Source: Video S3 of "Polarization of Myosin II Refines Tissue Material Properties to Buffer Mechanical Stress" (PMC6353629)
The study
The authors built a device that clamps a living explanted Drosophila wing imaginal disc (third-instar larva) between two elastic PDMS layers, with its central part suspended in culture medium over a microchannel. Pulling the layers stretches the tissue. They use it to test how an epithelium responds to mechanical stress and what non-muscle Myosin II does in this.

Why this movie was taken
To vary the size of the stretch. One disc is stretched in increasing steps, with 5 min pauses between steps; no RNAi or drug is mentioned for this movie. Left panel: E-cad::GFP (green), marking cell junctions. Middle: Sqh::mCherry (red), the Myosin II regulatory light chain; the authors note that Sqh::mCherry can form aggregates. Right: merge. The stretch axis is horizontal in the paper's analysis. The printed clock runs from 0 to 35 min over 8 frames (probably one per 5 min). The caption gives a scale bar of 5 µm, but none is evident in the frames checked. The strain at each step is not printed.

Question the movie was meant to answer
As the stretch is increased, what happens, if anything, to cell shape and to the distribution of Myosin II and E-cadherin?

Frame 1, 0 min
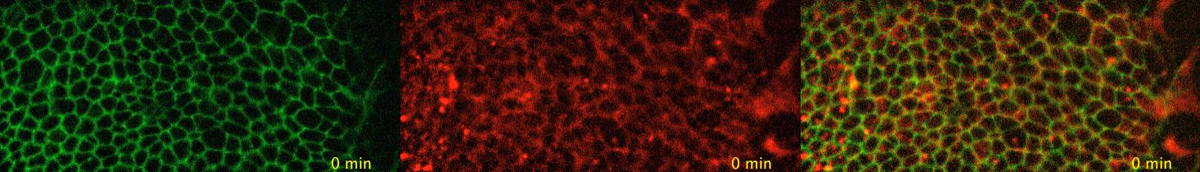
The wing disc epithelium is a single layer of tall, tightly packed cells, joined near their apices by a belt of adherens junctions. E-cadherin molecules on neighbouring cells bind each other there and connect through catenins to cortical actin. Non-muscle Myosin II pulls on that actin, so each cell outline is both an adhesive seam and a contractile cable. The balance of these pulls sets cell shape and tissue tension. In other epithelia, Myosin II often accumulates where load is higher, stiffening those junctions. Stepwise stretching asks whether this disc does the same, and whether the response scales with the strain.

At the start, presumably before any large stretch, E-cad::GFP traces a continuous network of closed polygons, so adhesion is intact. The cells show no strong common elongation. They vary in apical area, and a few large, rounded ones may be preparing to divide. Sqh::mCherry follows many outlines only faintly, over a substantial diffuse signal, with no clear bias toward junctions of one orientation. Much Myosin II therefore appears not to be concentrated at junctions. The brightest compact clumps are probably Sqh aggregates and should not be read as contractile sites. At one margin the junctional network gives way to Myosin-rich structures, perhaps a fold or another cell layer.

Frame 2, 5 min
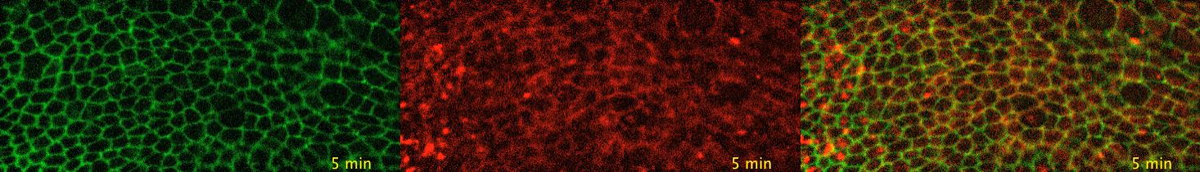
The epithelium has taken up its first stretch by deforming its cells. Followed from the same groups of cells, the sheet has lengthened by about 8% along the pull and narrowed across it, and apical outlines have gone from nearly isotropic to about 1.25 times longer than wide, to a similar degree on both sides of the view. E-cad::GFP still forms closed outlines with no gaps, so the junctions transmit the pull without cells separating. The Myosin-rich margin has been carried out of view, but most of the cells are the same ones, so the shape change is real deformation rather than a change of cells.

Myosin II has not clearly changed its pattern. Sqh::mCherry remains largely diffuse, with faint outlines. A few stretches of signal run along the pulling axis, including one beside a large cell, but junctions along the pull carry on average no more Sqh than transverse ones. A large round cell ringed by Sqh is probably in mitosis, when cortical Myosin normally helps cells round up, so its ring need not be a stretch response. Any broader Myosin response may need more strain or more time.

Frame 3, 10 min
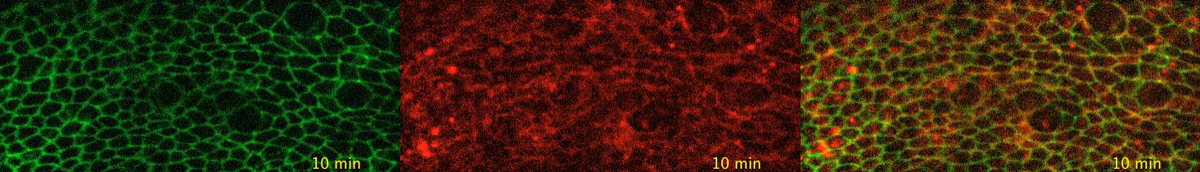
The epithelium has taken up a further stretch, again about 8%, by deforming its cells more. Apical outlines in the middle and far parts of the sheet are now close to 1.5 times longer along the pull than across it, while cells on the aggregate-rich side have changed least. E-cad::GFP still closes every outline that can be followed, so adhesion holds as load passes from cell to cell.

Myosin II shows only a hint of alignment with the load: short, broken streaks of Sqh::mCherry along the stretch axis are more widespread than at 5 min, though diffuse signal still dominates. Elongation alone places more junction length along that axis, and the slight excess of Sqh on these junctions is hardly greater than that of E-cadherin, so recruitment is not yet shown.

Several large cells stay nearly round among stretched neighbours, and some have enlarged since 5 min. If they are mitotic, their stiff, pressurised cortex probably resists deformation, leaving softer interphase neighbours to bend around them and absorb more of the strain.

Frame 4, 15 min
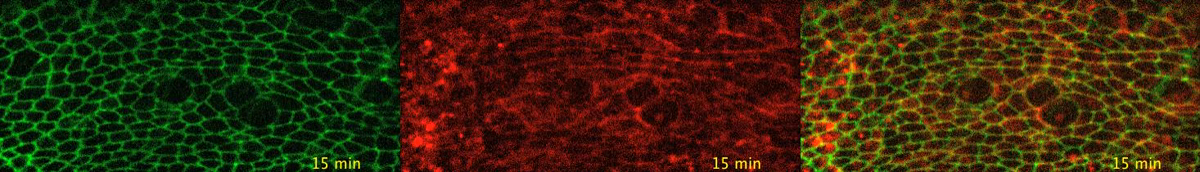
Myosin II now appears to be concentrating on junctions that lie along the load. Sqh::mCherry, only short broken streaks at 10 min, forms longer, sharper lines parallel to the stretch axis, some running past several cells, most clearly in the half away from the aggregate-rich side. Many overlap E-cad::GFP outlines, while transverse junctions carry less Sqh: axial junctions are now about 15 to 20% brighter than transverse ones. Elongation adds junction length along the axis but would not by itself make those junctions brighter, and E-cadherin shows no comparable bias, so a redistribution of Myosin is likely. Part of it comes from loss on transverse junctions. Tension probably keeps Myosin II bound to junctional actin or promotes new filament assembly where load is high, which would let those junctions resist further extension. In fly abdominal epidermis, junctions under raised tension do hold Myosin II more stably (PMC10022687).

The sheet has lengthened by roughly another 8% and its cells with it, to about 1.6 times longer than wide, yet the E-cadherin network stays closed, so adhesion bears the load. The large round cells still resist elongation, and one has a stronger Sqh rim, consistent with a mitotic cortex. The brighter clumps at one side are probably aggregates, not a stretch response.

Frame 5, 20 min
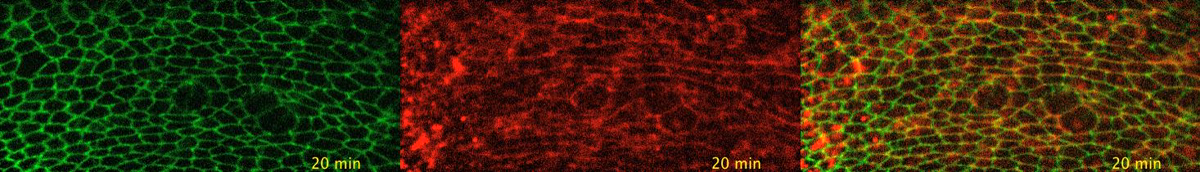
The Myosin II alignment with the load persists and now reaches more of the sheet. Sqh::mCherry lines parallel to the stretch axis extend into the middle region and toward the aggregate-rich side, where at 15 min they were fainter and more broken. Transverse junctions still carry less Sqh, by about the same margin as at 15 min, so the bias has spread rather than strengthened. Persistence into a second time point makes a brief focus shift a weaker explanation, and suggests that loaded junctions are retaining their Myosin filaments.

The sheet has stretched again, but by only 4 to 5%, about half the earlier steps, and the cells have elongated only slightly more. E-cadherin still closes their outlines without an obvious directional bias, so adhesion holds. The smaller extension need not mean that Myosin has stiffened the tissue, because the pull applied is not known.

Three large cells in the middle of the sheet stay round. One whose Sqh rim was indistinct at 15 min now has a clear ring, while E-cad::GFP around these cells looks weak. That fits mitosis: wing disc cells lower junctional E-cadherin as they round up to divide (PMC7132200), though a small difference in focal height could contribute.

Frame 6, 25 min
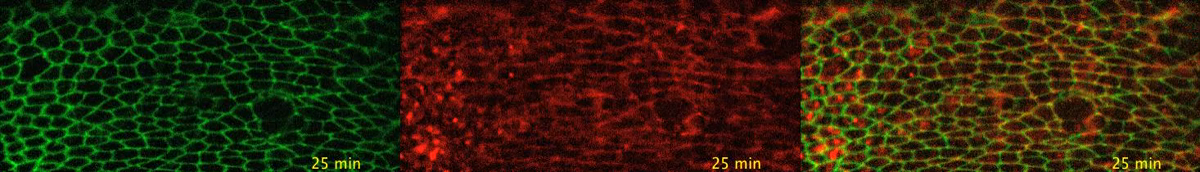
Myosin II remains organised along the load. Sqh::mCherry lines parallel to the stretch axis still run past several cells in the middle and far half of the sheet, standing out against a dimmer diffuse signal, which may partly reflect focus. Most transverse junctions stay weak in Sqh. The bias is no stronger than at 15 to 20 min, and the sheet has again lengthened by only about 4%. E-cadherin still closes the outlines, so adhesion holds.

On the aggregate-rich side, compact Sqh spots sit inside the E-cad::GFP outlines, many in cells that also had them at 20 min. That fits aggregates better than recruitment to junctions, though medial apical Myosin cannot be excluded.

Two of the three large round cells have probably just divided. Where the Sqh-ringed cell stood, two small dark profiles with faint E-cadherin now lie in line with the stretch, separated by a bright Sqh bar across the axis, as expected of a closing furrow or new daughter interface. In place of the lower cell of the neighbouring pair, small profiles flank another Sqh-rich band. Contraction itself was not captured, and two cases cannot show that stretch set the division axis. The third cell, the upper of the pair, remains large and rounded, with a less distinct Sqh rim.

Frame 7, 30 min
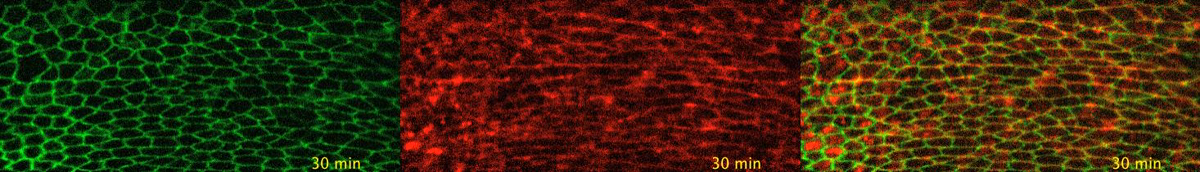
The epithelium is taking up another substantial stretch, about 8%, with Myosin II now more strongly organised along the load. Cells in the middle and far half are longer and narrower than at 25 min, while those on the aggregate-rich side stay wider and less aligned, having extended less, so strain is uneven across the sheet. In the elongated region, Sqh::mCherry forms brighter, more closely spaced lines spanning several cells, and axial junctions are about 25% brighter than transverse ones. A few such lines now also cross the aggregate-rich side. Load probably passes through these end-to-end junctions, where tension stabilises Myosin filaments on actin. Sqh background is also brighter and grainier, so the contrast between orientations is safer evidence than absolute intensity. The bias grew again as the extension returned to larger steps, after staying flat through the two smaller ones, which hints that it follows strain rather than time alone.

E-cadherin shows no matching enrichment. Its outlines stay closed where they can be followed, but remain dimmer in the far half, through dilution along lengthened junctions or a tilted focal plane.

The last large cell is still recognisable, now drawn out along the axis as a broad oval with faint E-cadherin. It may be leaving mitosis or dividing, or may at last be yielding to the stretch. At the first division site a compact Sqh focus remains, possibly a midbody.

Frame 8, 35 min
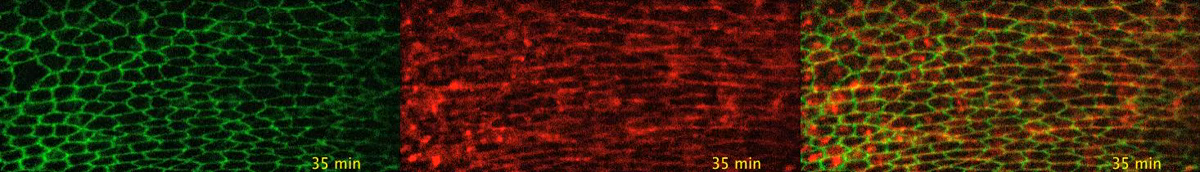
The sheet has lengthened by about another 8%, and Myosin II has become ordered still more along the load, more through alignment than through a clear rise in amount. In the middle and far half, Sqh::mCherry lines are straighter and more nearly parallel than at 30 min, but no brighter. Axial junctions are now about 30% brighter than transverse ones, with the latest gain coming mainly from transverse junctions losing Sqh. Cells there are more than twice as long as wide, so their end-to-end junctions probably act as near-continuous cables, with tension keeping Myosin on actin.

E-cadherin still closes the outlines that can be traced and shows no matching bias, though its dimness in the far half limits that comparison. Cells on the aggregate-rich side stay wider and keep compact Sqh spots, but Sqh lines along the axis are now visible there too. The last large cell is no longer distinct; ordinary elongated cells occupy its place, so it may have divided.

Across the series, Myosin polarity emerged after cell elongation was already visible, clearest first where cells were most elongated and reaching the less stretched side late, while adhesion held. The sheet ended about 60% longer and 20% narrower, which cell deformation alone roughly accounts for, so little rearrangement is needed. Because strain and elapsed time rose together, the movie cannot firmly separate a response to strain from a slow response.

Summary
The wing disc epithelium carries stretch through E-cadherin junctions coupled to cortical actin, on which Myosin II pulls. Cell neighbourhoods show that the sheet lengthened at every interval, by about 8% in each of the first three, 4 to 5% in the next two and 8% in the last two, ending about 60% longer and 20% narrower. At 0 min, cells showed no strong common elongation and Sqh::mCherry was largely diffuse. By 5 to 10 min, cells had become about 1.25, then 1.5 times longer than wide, with Myosin II showing only short, broken streaks. At 15 min, Sqh formed longer lines parallel to the load; at 20 to 25 min, during the smaller steps, these spread but the bias did not strengthen. At 30 to 35 min, cells lengthened again to about twice their width and the bias grew, to axial junctions about 30% brighter than transverse ones. E-cadherin kept traceable outlines closed throughout. Tension probably stabilises Myosin filaments on loaded junctions, forming multicellular cables that could limit extension, though stiffness was not measured. Large round cells, probably mitotic, stayed round among stretched neighbours; two had probably divided by 25 min, and the third became oval by 30 min and indistinct by 35 min.

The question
Largely answered for pattern, only partly for scaling. As stretch increased, cells elongated about as much as the sheet itself, so little cell rearrangement is needed to explain it. Myosin II changed from no orientation bias (0 to 5 min) to bias along the load (clear from 15 min, strongest at 35 min), through a gain on axial junctions since 5 min and a loss from transverse ones. E-cadherin showed no comparable bias, and no gaps opened between traceable cells. The bias stayed flat during the smaller steps and grew during later larger ones, hinting that it follows strain. However, strain and time rose together, there is no unstretched time control, and changing brightness and focus prevent a reading of total Myosin II.

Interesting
1. Large round cells resisted elongation, some with Sqh rims (10 to 25 min), and two were then replaced by small profiles flanking a Sqh-rich band, lying roughly in line with the stretch (25 min). A stiff mitotic cortex could shift strain onto neighbours, and stretch might orient division. Resistance is fairly clear; division is probable, its orientation by stretch unproven from two cases. A histone marker, faster imaging, Rho kinase inhibition and an unstretched control would test this.

2. Cells on the aggregate-rich side stayed wider and kept compact Sqh spots, and that side lengthened less overall, by about 40% against 60% or more elsewhere; Sqh lines appeared there mainly late (30 to 35 min). Strain is uneven, perhaps because the side is stiffer or held differently. The difference is clear, its cause uncertain. Z-stacks, stiffness mapping and a differently tagged Sqh would separate these explanations and identify aggregates.

3. E-cadherin in the far, highly elongated region dimmed unevenly after 20 min, by about 20% at 35 min, while Sqh on axial junctions did not fall. Lengthening junctions may dilute E-cadherin, or endocytosis may remove it. Confidence is low, because signal inside the cells dimmed too, so imaging depth or focal tilt could explain much of it. Z-stacks, total E-cadherin per junction, FRAP and blocking endocytosis would test this.

